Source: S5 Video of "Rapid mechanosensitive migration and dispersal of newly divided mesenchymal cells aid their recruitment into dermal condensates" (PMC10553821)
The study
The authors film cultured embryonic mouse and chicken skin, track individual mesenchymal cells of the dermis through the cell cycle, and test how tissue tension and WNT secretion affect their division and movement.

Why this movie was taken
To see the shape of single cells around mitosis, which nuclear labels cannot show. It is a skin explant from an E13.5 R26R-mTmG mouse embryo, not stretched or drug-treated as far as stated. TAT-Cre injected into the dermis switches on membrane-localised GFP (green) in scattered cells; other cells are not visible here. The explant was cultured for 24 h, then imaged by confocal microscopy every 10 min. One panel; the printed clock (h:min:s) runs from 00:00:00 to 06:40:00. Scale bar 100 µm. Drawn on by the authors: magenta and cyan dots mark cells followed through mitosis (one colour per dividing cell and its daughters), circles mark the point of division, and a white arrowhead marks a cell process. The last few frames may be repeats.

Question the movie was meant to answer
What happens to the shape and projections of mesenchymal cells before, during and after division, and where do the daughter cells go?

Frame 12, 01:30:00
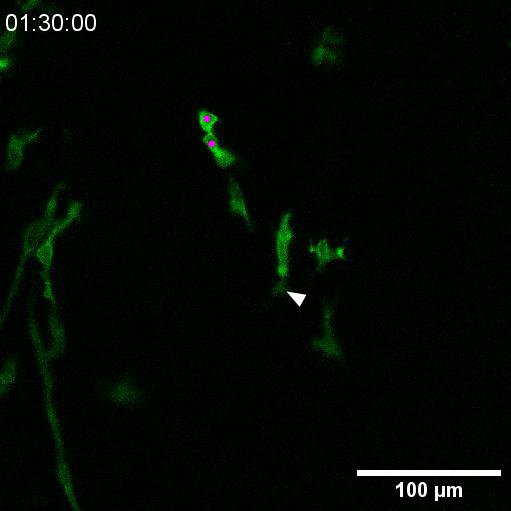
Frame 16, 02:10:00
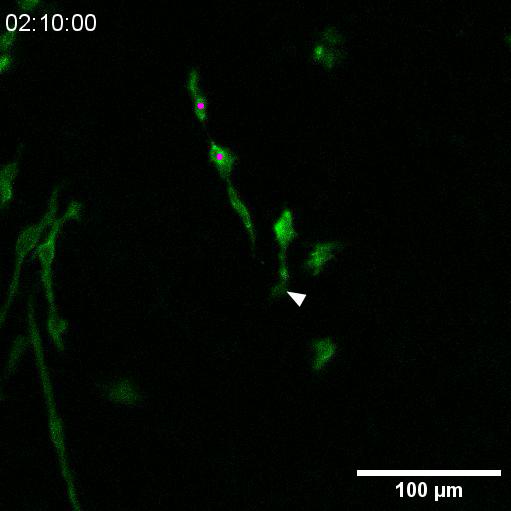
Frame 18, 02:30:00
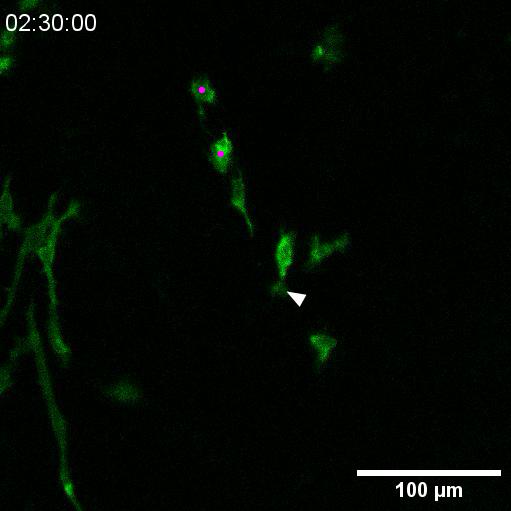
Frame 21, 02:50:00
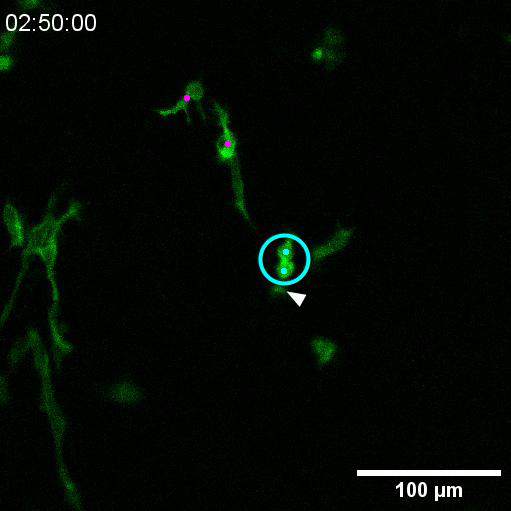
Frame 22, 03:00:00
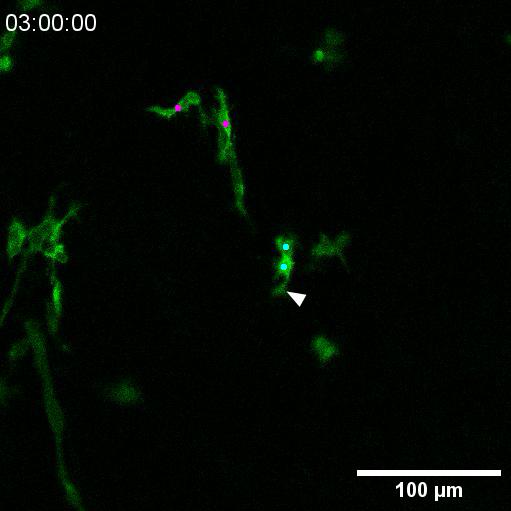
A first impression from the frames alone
A mesenchymal process tip keeps its place through mitosis and becomes one daughter's path, then her rear tether. Seen: the tip stays within a few µm from 01:10 to 06:40, although the mother rounds (02:40), divides (02:50) and her lower daughter flows through the site (03:00-03:20) and ends about 45 µm beyond it. From about 05:20 to the end she hardly advances while her thin rear still ends there. Known: retraction fibres can guide daughters back over the mother's footprint in flat culture. Inference: one matrix adhesion is inherited whole by one daughter, giving her first a track and later a brake. The drawn circle covers the join at 02:40-02:50, so continuity in mitosis is not proven.

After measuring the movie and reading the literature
A cell's foothold outlasts division; braking unproven
In cultured mouse embryonic skin, a small foot of one dividing dermal cell is seen at the same spot, within about 2 µm, before, during and after division, and later marks one daughter's rear; its link to the rounded cell is not visible in the single plane printed, and nothing shows that it slows her.

First, what counts against the finding. The step that matters most, an unbroken link through mitosis, is not visible. The reader thought the authors' circle hid it. Fig 1H prints the same division without marks, and there the foot lies apart from the rounded cell with a dark gap, in one optical plane. A thin or out-of-plane link remains possible. Ten to twenty minutes after division the daughter's body covers the spot, so continuity is untested there too. No cutting or adhesion marker exists, so braking is untested as well.

What is seen is nevertheless clear. The mother's body starts on the spot, stretches upward and leaves a dim foot from 00:20. The painted arrowhead never moves, but the foot, measured separately, keeps its place: its peak moves 2.1 µm from before to after division, while a static blob shows no matching drift. It brightens in mitosis, is joined by a strand to the lower daughter at 03:00, and from 03:30 is a swelling at or near her rear end.

The other marked division is partly similar. That mother also leaves a round foot which lasts through mitosis, and the nearer daughter moves into it and stays about an hour. So a lasting foot entered by the nearer daughter is seen in 2 of 2 marked divisions of this movie. But that daughter then reversed, and another labelled cell confuses the spot, so a rear anchor is clear in only 1 of 2. In three marked chicken divisions none is clear and one is ambiguous; the periderm pair has none.

The brake does not hold up. She moved back toward the foot at 03:50-04:20, and her tail is nearly straight, which would fit tension. Yet she then advanced from 17 to 45 µm with the foot in place, and stopped as her front shortened. Her sister, with a nearly fixed tail elsewhere, stopped advancing too, and 4 of 4 daughters were slow at 150-180 min after birth, the magenta pair later speeding up again. The paper's population data give about three hours for the fast phase.

The authors already report retention of major processes followed by migration along their tracks, citing this movie. Fibres that guide daughters to the mother's footprint are known in culture, and retained processes in vivo in other cell types. What remains new is one cell whose rear later sits on the mother's foothold. Original stacks would test the link; cutting the tail after 05:20 would test the brake.

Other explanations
1. The link is lost in mitosis and the daughter grows back to the spot, or her new rear (the inter-daughter strand) attaches there. For: gap in Fig 1H at 0 and 10 min; body covers the spot at 03:10-03:20; strand runs through the spot until about 04:00. Against: 2 µm match; the blob is there as soon as the body clears; a thin or out-of-plane link would also look like a gap. About 0.3.
2. Separate object (another cell's process or debris). For: patch looks detached in Fig 1H; similar brightness early and late. Against: brightens with mitosis, joined at 03:00, arises where the mother's body lay. About 0.12 (overlaps with 1).
3. The tether brakes the daughter. For: tail nearly straight (path/chord 1.02-1.06, frames 33-44); she moves back about 10 µm toward the foot at 03:50-04:20. Against: she then goes from 17 to 45 µm with the foot in place; her front beyond the nucleus dot shortens from 16 to about 10-13 µm; her sister, with a nearly fixed tail tip elsewhere, also stops advancing; 4 of 4 daughters are at 0.11-0.21 µm/min at 150-180 min after birth, and the paper puts the end of fast migration at about 3 h. No cutting test. About 0.08.
4. Drift or drawn-mark artefact: excluded for the position. About 0.02.

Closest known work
PMC10553821 (source, opened): same cell; reports the persisting process and migration along its track; does not state the rear-anchor phase or a brake.
PMC7614879 (opened): nearest outside paper. Retraction fibres stay attached at their tips in mitosis and guide daughters back to the mother's footprint; same principle, but MCF10A in culture, where daughters refill the footprint and do not pass beyond it.
PMC7619237 (opened): 'isomorphic' divisions keep interphase shape and long processes in endothelial and neural crest cells in vivo; no fixed foot that becomes a rear, in the passages read.
PMC4872764 (opened): elongated division of cancer cells in collagen microtracks; most withdrew protrusions first.
PMC10104879, PMC6122981, PMC9106588 (abstracts only): mitotic adhesion remodelling.
Left as new: only that the foot's place later marks one daughter's rear (1 cell). Searches 20-22, 27-31, 37 found no paper on an inherited process braking a daughter.

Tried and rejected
My first draft said the other S5 division has no equivalent foot and that Fig 1H shows none: both wrong. It also used 'embryonic dermis' as if intact: this is an explant. Tail straightness in checks was discarded (arrowhead in the window; wrong dot positions from merged components); a check is used. The first drift boxes were empty or clipped; a check replaces them. The foot-window centroid is biased by the attached body; the local peak is used. 'Only the daughter with the inherited foot stalls' was rejected (4 of 4 slow). 'The circle hides an intact join' is not supported by Fig 1H.

